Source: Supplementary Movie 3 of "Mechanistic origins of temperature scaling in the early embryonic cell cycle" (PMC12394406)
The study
The authors film early embryos of several cold-blooded species held at different temperatures, and use frog egg extracts and mathematical models, to ask how temperature affects the timing of the early embryonic cell cycle.

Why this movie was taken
It is one of the recordings used to score the timing of early divisions in the frog Xenopus tropicalis, here at 21 °C; a companion movie shows the same species at 26 °C. Eggs were fertilized and imaged by time-lapse in a temperature-controlled chamber. No fluorescent marker or drug treatment is described; the view is of the surface of whole, opaque embryos. It is a single panel with several embryos in the field, lying in different orientations, some cut off by the frame edge. The printed clock (hours:minutes) runs from 00:00 to 01:02 over 63 frames, about 1 min per frame; its zero appears to be the start of the movie rather than fertilization, as furrows are already visible. Playback is 5 frames per second. No scale bar is given.

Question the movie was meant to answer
When do cell divisions occur in each embryo at this temperature, and how long are the intervals between them?

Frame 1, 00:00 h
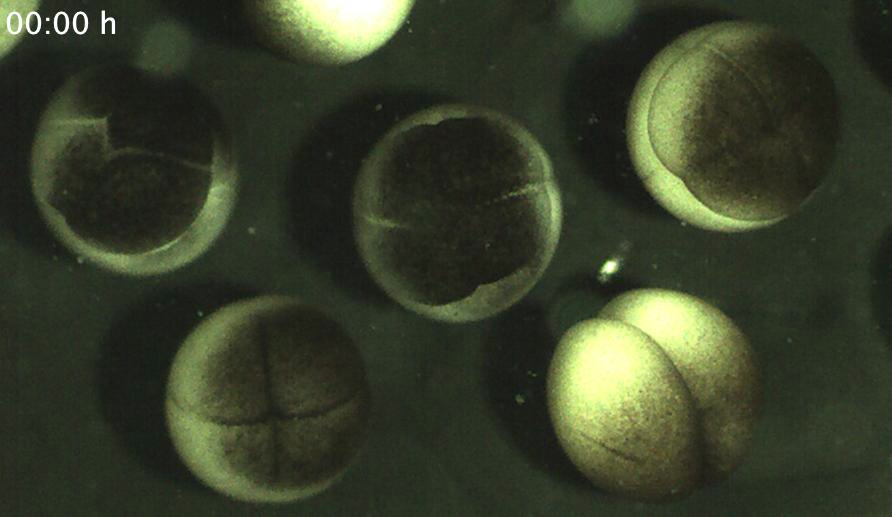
Each sphere is a very large *Xenopus tropicalis* embryo, with a pigmented animal half and a pale, yolk-rich vegetal half. From other work, early frog embryos cleave without growing, alternating rapidly between DNA replication and mitosis on maternal supplies. Cyclin B accumulates and activates Cdk1 to drive mitosis; the APC/C then destroys cyclin, Cdk1 activity falls, and cytokinesis follows. Microtubule asters position an actomyosin furrow, which cuts from the animal surface toward the vegetal pole while new membrane is inserted behind it. Yolk hides nuclei and spindles here, so a furrow is a slightly delayed surface report that a mitosis has ended. Intervals between successive furrows in one embryo therefore measure the cycle period, which the study asks about at 21 °C.

The embryos are already in early cleavage, but not all at one stage. One seen from its animal side carries two crossing furrows, marking four blastomeres. Its neighbour, turned to show mostly vegetal surface, is deeply split in two, and a short crease on the pigmented side of one blastomere is probably the second cleavage just starting. The upper-right embryo has furrows on its cap and a thin, notched arc running around its pale flank, so it has probably just made its third, equatorial cut. The left-hand and central embryos have stepped or scalloped cell boundaries, so they are probably beyond four cells as well, though their orientation makes exact counts uncertain. Each embryo runs its own clock.

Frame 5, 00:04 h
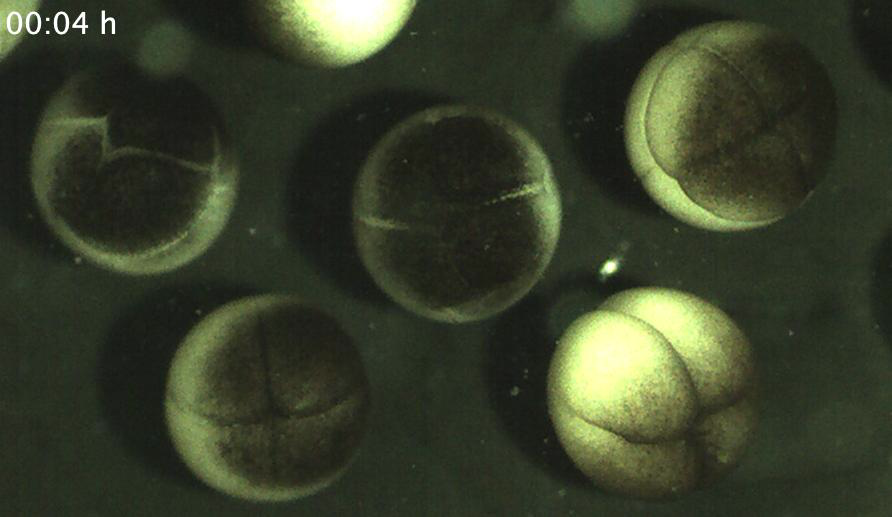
The two blastomeres of the mostly vegetal-facing embryo complete a surface furrow almost in step, so both have just left mitosis. The crease already present on one cell lengthens to the deep older furrow within about a minute; its neighbour is clearly indented by 00:02, and by 00:04 both furrows have deepened into rounded cell outlines. The ring's ingression is thus quick to span the surface and slower to deepen. The close timing fits sister cells inheriting the same Cdk1 oscillator phase.

This is probably the second cleavage, taking the embryo from two cells to four. The near daughters each keep both pigmented and pale surface, as expected if the new plane still contains the animal–vegetal axis; in this species the second cleavage does, while the third lies slightly above the equator (PMC4684228).

In the upper-right embryo, a groove crossing the animal cap darkens while the arc on its pale flank stays clear. In the central embryo, the scalloped edge of the pigmented cap, sharp at 00:00, softens by 00:04, so it is probably relaxing after a recent cut. The four-cell embryo shows no definite new furrow, so the embryos differ in phase.

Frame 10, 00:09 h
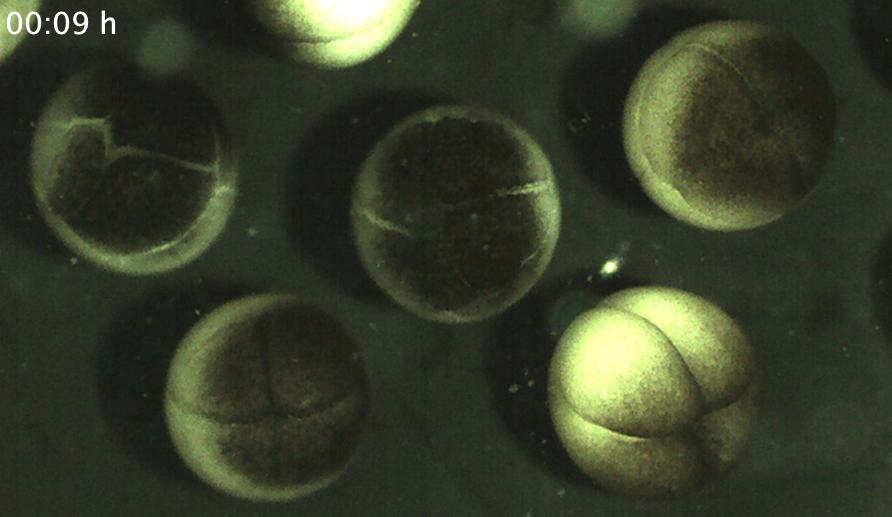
A new division is under way in the embryo cut off at the top edge: a curved furrow appears across its pale surface at about 00:07 and is distinct by 00:09. It starts roughly six minutes after the cleavage in the vegetal-facing embryo, fitting separate Cdk1 clocks with different phases. The central embryo gains a faint short line near its margin from about 00:08, possibly another furrow starting.

Elsewhere, blastomeres settle after dividing. In the vegetal-facing embryo the recent furrow stays, but its outline smooths, and the groove between the pigmented cells becomes less distinct. The upper-right embryo's furrows fade progressively, as does one arm of the cross in the four-blastomere view. The cells have probably not fused; more likely their cortices relax and neighbours press together, flattening the surface groove, though a focus change could contribute. Furrow onset is therefore a better timing mark than furrow visibility.

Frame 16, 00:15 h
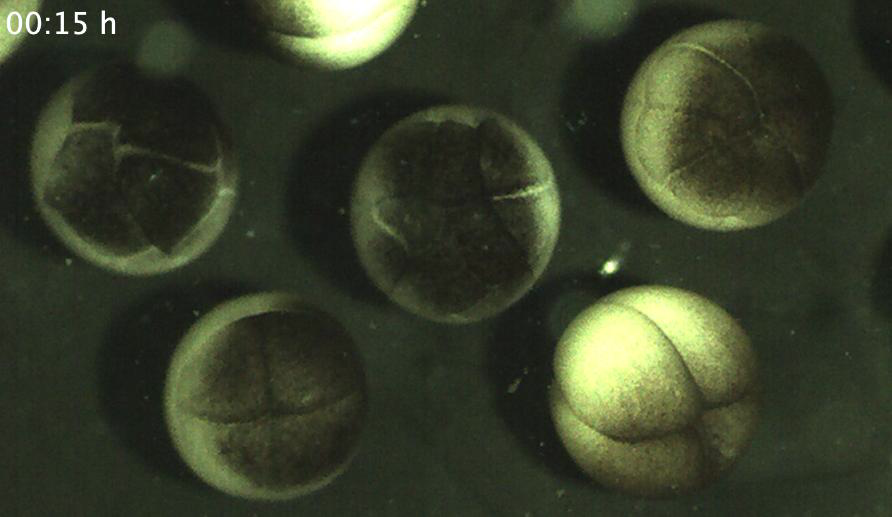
Four embryos now enter cytokinesis within a few minutes of each other, each presumably having just destroyed its cyclin B and left mitosis. In the left-hand embryo, the edge of the pigmented cap notches at about 00:10-00:11, and a furrow joins that notch to the older cell boundaries by 00:13-00:15. The central embryo notches at its margin at about the same time, then cuts a dark furrow across the pigmented cap by 00:13, roughly crosswise to its older furrows.

The four-cell embryo makes what is probably its third, equatorial cleavage, seen nearly edge-on. A faint line appears along the upper edge of its pale rim at about 00:09, extends round the flank by 00:11-00:13, and turns the smooth pigment margin there into a sharp cell border. Its animal cross is unchanged because this plane passes below it.

In the upper-right embryo, the faded old furrow sharpens again at about 00:12, just before new furrows appear at the edge of its pigment at 00:13-00:15. Its return supports relaxation rather than fusion; rising cortical tension around division probably rounds the cells and reopens the groove.

The vegetal-facing embryo shows no new furrow and its grooves flatten further, so its next cleavage comes more than about 11 minutes after the last.

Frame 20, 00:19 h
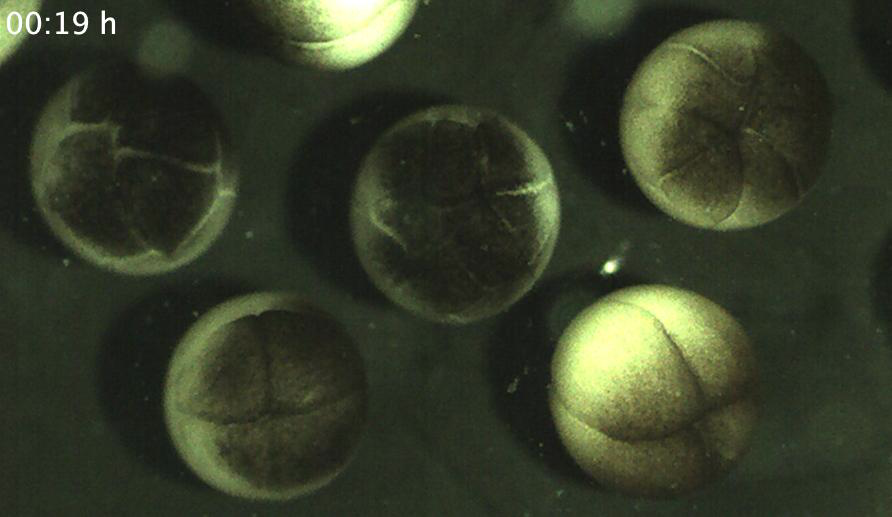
The blastomeres of the upper-right embryo now complete the round of cytokinesis that began at the edge of the pigment at about 00:13. Faint lines on the pigmented cap at 00:16 become distinct furrows by 00:17 that converge near its centre, one curving down to the paler margin where a notch was already forming. By 00:19 the furrows have sharpened into well-outlined cells. Several cells cutting within a few minutes fits sisters sharing a Cdk1 phase. The radiating pattern suggests meridional cleavage, with spindles lying roughly parallel to the surface; coming after a cut around the flank, it is probably the fourth.

In the central embryo, further lines become clearer on the cap, probably the same division round still finishing. The left-hand embryo keeps its recent furrow with no new one.

The vegetal-facing embryo still shows no new furrow about 15 minutes after its last, so its cycle is longer than that; the old groove merely flattens, its edges slightly uneven by 00:19. In the four-cell embryo, the sharp border left by the equatorial cut persists to about 00:18 and is only beginning to soften, with a small notch where it meets the older furrow.

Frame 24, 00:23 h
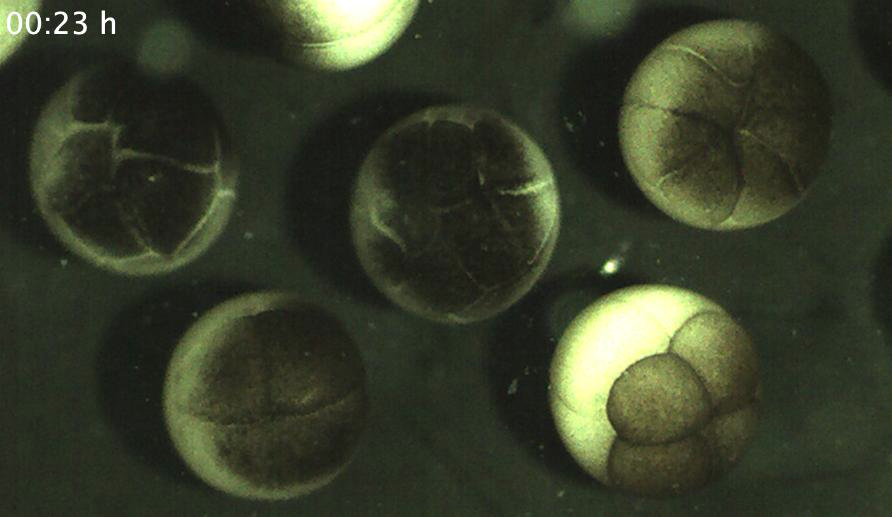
The blastomeres of the vegetal-facing embryo have entered cytokinesis again, almost together, as their shared Cdk1 phase would predict. Until 00:20 each large cell still graded from pigmented to pale. A faint furrow starts across the nearest one at 00:21, and by 00:22 it and its neighbours are cut into smaller pigmented cells and larger pale ones, then round up by 00:23. This unequal cut is probably the third, equatorial cleavage; in frogs nuclei and spindles sit nearer the animal pole, away from dense yolk, which makes that division unequal. The previous crease was already visible at 00:00, so furrow onset to furrow onset is about 20–21 minutes here. The old groove between the pale cells flattens while the animal daughters bulge, probably reflecting different cortical tension or adhesion.

In the upper-right embryo, a furrow on the paler flank becomes clearer and runs into the cap centre, apparently finishing its current round. The four-cell embryo shows no new furrow; the border left by its equatorial cut blurs and the shorter arm of its cross fades, as expected between divisions.

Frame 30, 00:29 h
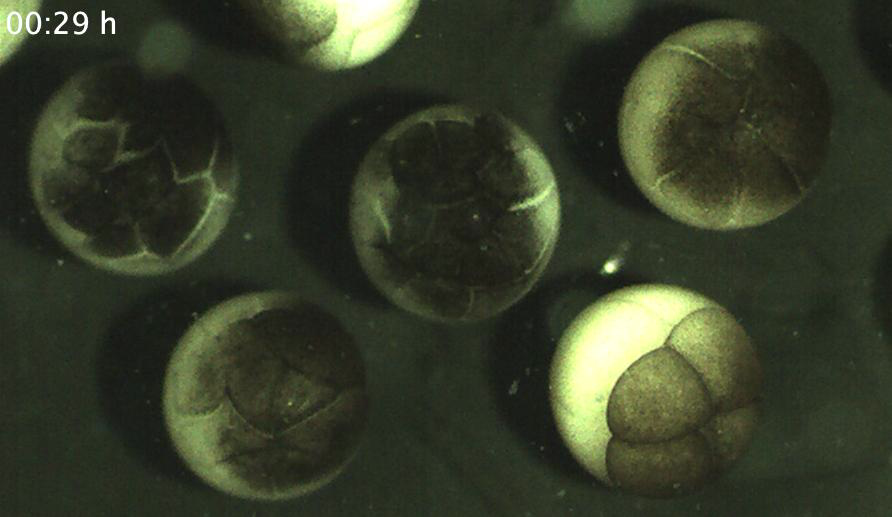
Four embryos pass through cytokinesis within a few minutes, each presumably just out of its own mitosis. The top-edge embryo goes first: a pigmented cell rounds out of its paler surface from about 00:25, roughly 18 minutes after its previous furrow; the sharp edge between pigmented and pale cells suggests a cut across the animal–vegetal axis. In the left-hand embryo, a nearly straight cell boundary kinks into a zigzag by 00:27 while a small cell becomes outlined on the paler flank. New contractile furrows probably pull on the older junctions. That gives about 15-16 minutes since its last onset, though asynchronous blastomeres blur this figure. The central embryo gains new marginal notches and lines at almost the same time, its next round, after a similar 15 minutes.

The former four-cell embryo divides again: faint creases at about 00:26-00:27 become curved furrows by 00:28-00:29 in all the animal cells, bending the straight older groove into a V. They close off a central pair of animal cells, still separated by the shorter arm of the old cross. This is probably the fourth cleavage, about 17 minutes after the equatorial cut began at 00:09.

The upper-right embryo's grooves fade, and the vegetal-facing embryo's bulging daughters flatten against each other, both consistent with post-division relaxation.

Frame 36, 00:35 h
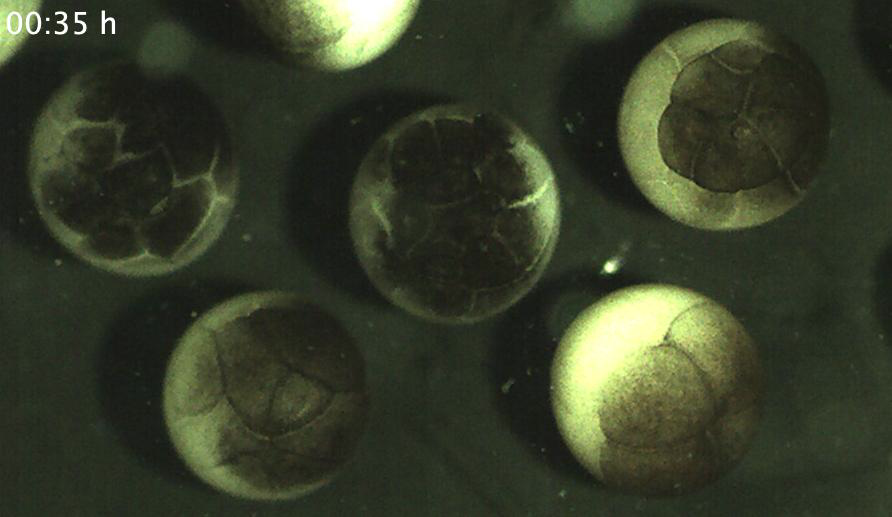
The upper-right embryo's blastomeres now divide across the animal–vegetal axis. Its pigment still grades smoothly at 00:29. A faint edge appears at about 00:30-00:31, and arcs from neighbouring cells join by 00:33-00:35 into a scalloped ring separating dark animal daughters from paler vegetal ones. Each lobe is probably one cell's own furrow, nearly in step with its neighbours, as a shared Cdk1 phase predicts. The previous, radiating furrows first notched the pigment edge at about 00:13, so the interval is roughly 16-17 minutes and the cleavage plane has turned; this is probably the fifth cleavage. The radial grooves sharpen again, consistent with renewed cortical tension.

In the former four-cell embryo, furrows lengthen and join, fully outlining the central pair of animal cells by about 00:31, so cytokinesis there is finishing. The central embryo gains faint boundaries across its cap, probably completing its round.

The vegetal-facing embryo shows no new cut about 14 minutes after its last; its animal daughters flatten until the boundary looks like a pigment gradient. The top-edge embryo's groove softens similarly.

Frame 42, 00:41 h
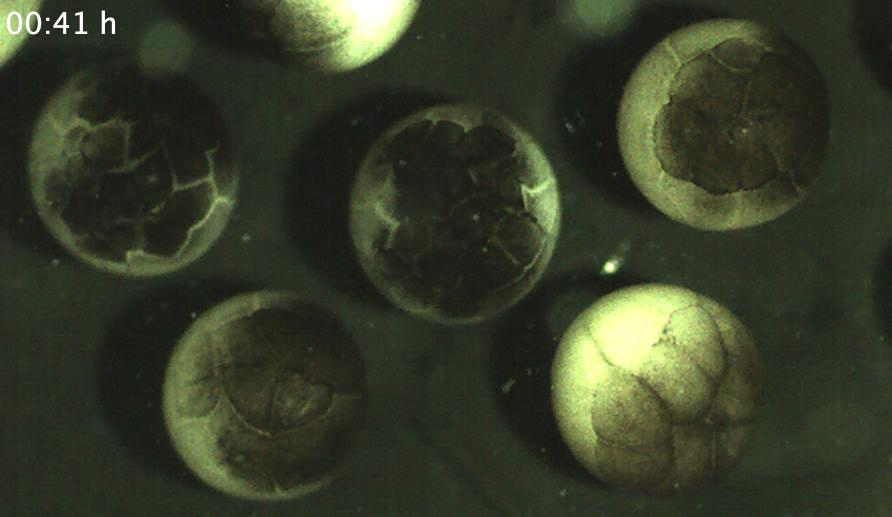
The vegetal-facing embryo enters its next cytokinesis, so its blastomeres have presumably just inactivated Cdk1 together. The flattened animal daughters bulge and sharpen at about 00:38, when a crease already marks one of them. By 00:39 a furrow splits the nearest animal cell while a fainter one runs into the pale vegetal cell below, and both deepen by 00:41. The cut runs along the animal–vegetal axis, as expected for a fourth cleavage after an equatorial third. Onset to onset is about 17-18 minutes, shorter than the earlier 20-21. The fainter vegetal furrow may reflect yolk slowing ingression, or simply low contrast on pale cytoplasm.

Cell boundaries in the central and left-hand embryos kink into steps by 00:39-00:41, probably where new furrows pull on older junctions. That puts a next round roughly 14 minutes after the last, though overlapping furrows make this uncertain. In the top-edge embryo, a cleft opens beside the pigmented cell at about 00:39 and the cell rounds up over the next two minutes, roughly 15 minutes after its last furrow. The former four-cell embryo gains faint creases on its pale flank, its next division probably starting. The upper-right embryo shows no clear new cut, and its radial grooves soften.

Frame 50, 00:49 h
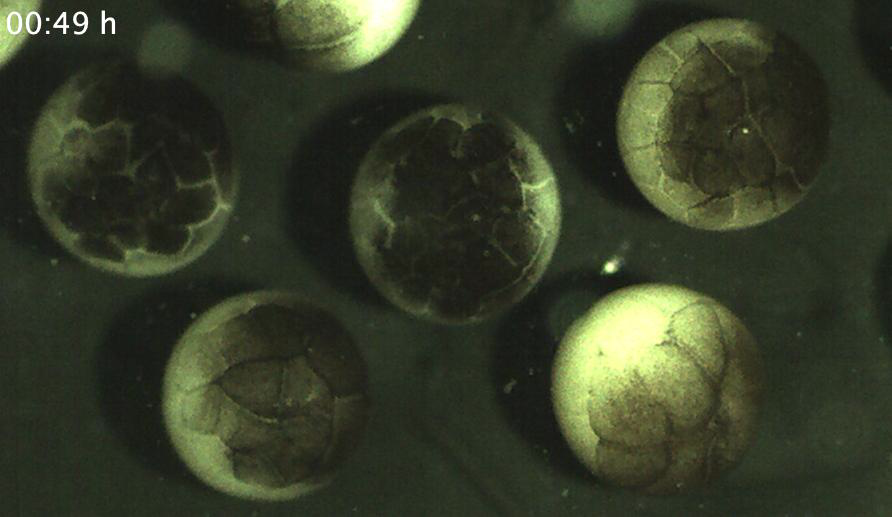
The upper-right embryo's blastomeres divide again, presumably just out of another mitosis. Its cap is quiet until about 00:45. Faint lines then cross the pale flank at about 00:46, and by 00:48-00:49 several furrows cut both vegetal cells and pigmented cap. They run across the earlier ring-shaped cut, so the division plane has turned again. Onset to onset is about 16 minutes, close to the previous 16-17.

The former four-cell embryo goes first: the creases that began at about 00:41 become, by 00:42-00:44, a furrow that arcs across the larger of the two central animal cells and leaves a lens-shaped pair at the pole, while a crisp edge separates pigmented from pale cells on the flank. Its interval is about 15 minutes, after roughly 17 for the round before. The top-edge embryo's pigmented cell is fully rounded by about 00:44, finishing the round that opened near 00:39.

The left-hand embryo's kinked boundaries round into lobes as its round finishes, and the central embryo's marginal notch deepens. The vegetal-facing embryo only relaxes, its pale furrows fading.

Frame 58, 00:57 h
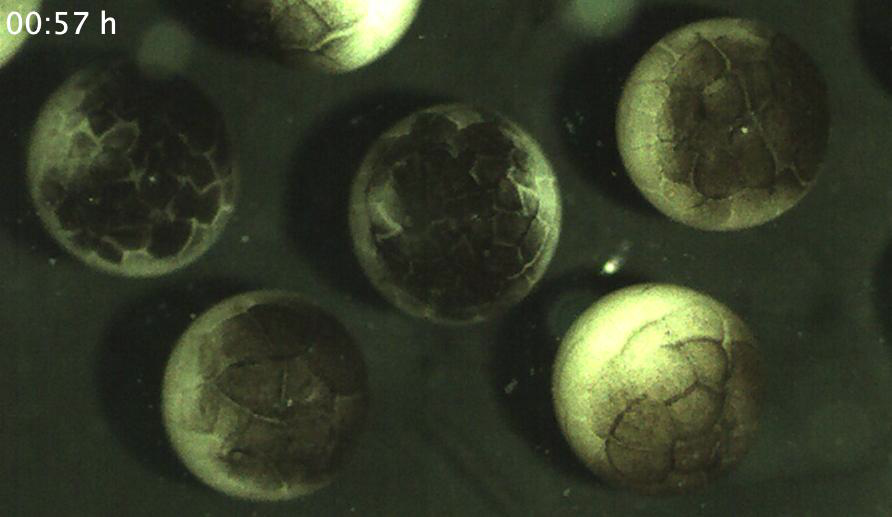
The vegetal-facing embryo enters another cytokinesis, with animal and vegetal blastomeres almost in step despite their different size and yolk load, as expected if they still share a Cdk1 phase. Its grooves only fade until about 00:54. A faint furrow marks the pale cells at 00:55, by 00:56 furrows cross both the pigmented cells and the pale vegetal ones, and by 00:57 the animal daughters are rounded. The cuts run across the animal–vegetal axis, so the division plane has turned again, probably at the fifth cleavage. Onset to onset is about 17-18 minutes, the same as the previous round, after roughly 20-21 before that.

The left-hand and central embryos divide too: their boundaries kink and outline smaller cells from about 00:53 to 00:57, roughly 14-16 minutes after their last round. They have stayed in step with each other through the movie. The top-edge embryo gains branching furrows at 00:56-00:57, about 16-17 minutes after the cleft near 00:39.

The upper-right and former four-cell embryos mostly relax between divisions, their grooves softening.

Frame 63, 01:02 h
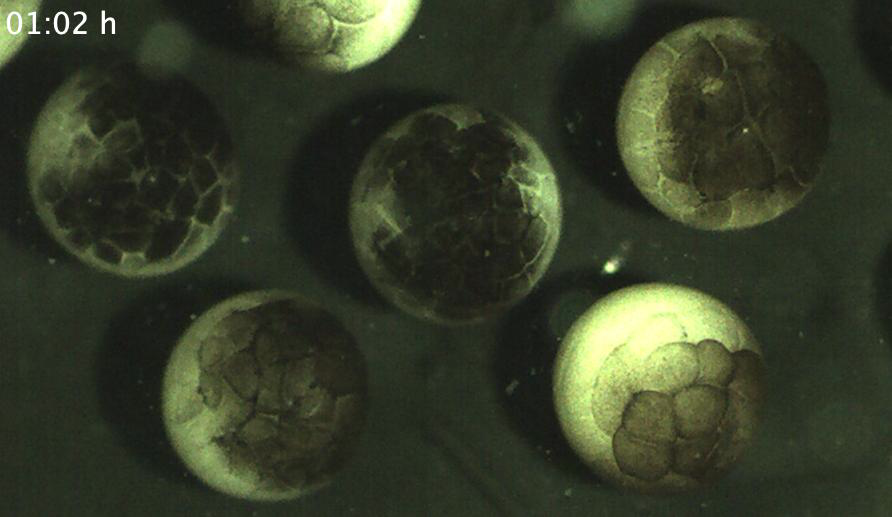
The vegetal-facing embryo completes its cytokinesis while the former four-cell embryo carries out another. In the former, the animal daughters bulge into crisp, rounded cells by 00:59-01:00. The fainter arc that opened in the pale cytoplasm alongside them stays visible and now bounds an intermediate tier between them and the yolkiest cells. This supports a cut across the animal–vegetal axis. The vegetal furrow stays shallow, perhaps because yolk resists ingression, although pale cytoplasm also gives less contrast.

In the former four-cell embryo, creases are distinct by about 00:58, and by 01:01-01:02 the cap and its pigment border are divided into many small cells. Its onset-to-onset interval is about 16-17 minutes, close to its previous 15.

The left-hand embryo's new boundaries join into smaller polygons and the top-edge embryo's cells round up, so both are finishing their rounds. The upper-right embryo shows no definite new furrow about 16 minutes after its last. Most intervals here are therefore roughly 14-18 minutes at 21 °C, with only the vegetal-facing embryo's probable second-to-third cleavage longer, at about 20. Sister cells stay nearly synchronous, while most embryos differ in phase.

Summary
Early frog embryos split a large egg into ever smaller cells without growing. From other work, cyclin B–Cdk1 drives each mitosis, its inactivation allows cytokinesis, and asters place the furrow. The yolk hides nuclei here, so furrows are the readout. The vegetal-facing embryo cut at about 00:00–00:02, 00:21, 00:38 and 00:55–00:56, probably its second to fifth cleavages. The upper-right embryo, already ringed by an equatorial furrow at the start, cut around its animal pole from about 00:13, across the animal–vegetal axis at 00:30, and across that cut at 00:46. The four-cell embryo made its third cut nearly edge-on from 00:09, then divided at about 00:26–00:27, 00:41 and 00:57–00:58. The left-hand and central embryos divided in step with each other, around 00:10, 00:26, 00:40 and 00:55. Sister cells divided almost together, even when unequal in size and yolk, while most embryos differed in phase. By 01:02 several pigmented caps were mosaics of small cells. Between rounds grooves flattened, then often sharpened again near division.

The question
The movie largely answers it. Most intervals at 21 °C are about 14–18 minutes, averaging near 16 across six embryos. The vegetal-facing embryo gives about 20, then 17–18 and 17–18 minutes. The upper-right embryo gives about 16–17 and 16, and the former four-cell embryo about 17, 15 and 16–17. The left-hand and central embryos give roughly 14–16, less certain per furrow because furrows overlap. The top-edge embryo (furrows near 00:07, 00:25, 00:39–00:41 and 00:56) gives about 15–18, but is only partly visible. Each onset is uncertain by a minute or more, and cleavage numbers are inferred. In the companion 26 °C movie, rounds late in the recording are roughly 12–13 minutes apart, so cleavage is faster when warmer. That movie holds a still image from about 00:11 to 00:31, and two temperatures alone cannot give a scaling law.

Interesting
1. The vegetal-facing embryo's second-to-third interval, about 20 minutes, was the longest seen; its next two were both 17–18, and the other embryos show no steady trend. Early cycles may settle to a shorter period, but different furrow visibility or slight warming could explain it. Confidence is low, with one embryo and a difference near the timing error. Test: follow many embryos from fertilization with logged temperature and a Cdk1 activity sensor.

2. Grooves faded between divisions and sharpened again, sometimes just before new furrows (upper-right embryo, 00:12). In amphibian eggs a surface relaxation wave accompanies entry into M-phase and a contraction wave accompanies exit (PMC5636809), so a similar cycle of cortical tension probably rounds and relaxes these cells. I am sure of the fading, moderately sure of the cause. Test: measure cortical stiffness alongside Cdk1 activity, and inhibit RhoA or myosin.

3. Smoothly graded pigment became a sharp border after animal–vegetal cuts (four-cell embryo, 00:09–00:13; vegetal-facing, 00:20–00:23; upper-right, 00:29–00:35), then looked graded again as cells flattened. Such a border can therefore reveal an equatorial cut seen edge-on, and the cut is easily missed once it blurs. Partitioning of cortical pigment, rounding and lighting could all contribute. Confidence in the mechanism is low. Test: track pigment granules and membrane under even lighting from several angles.

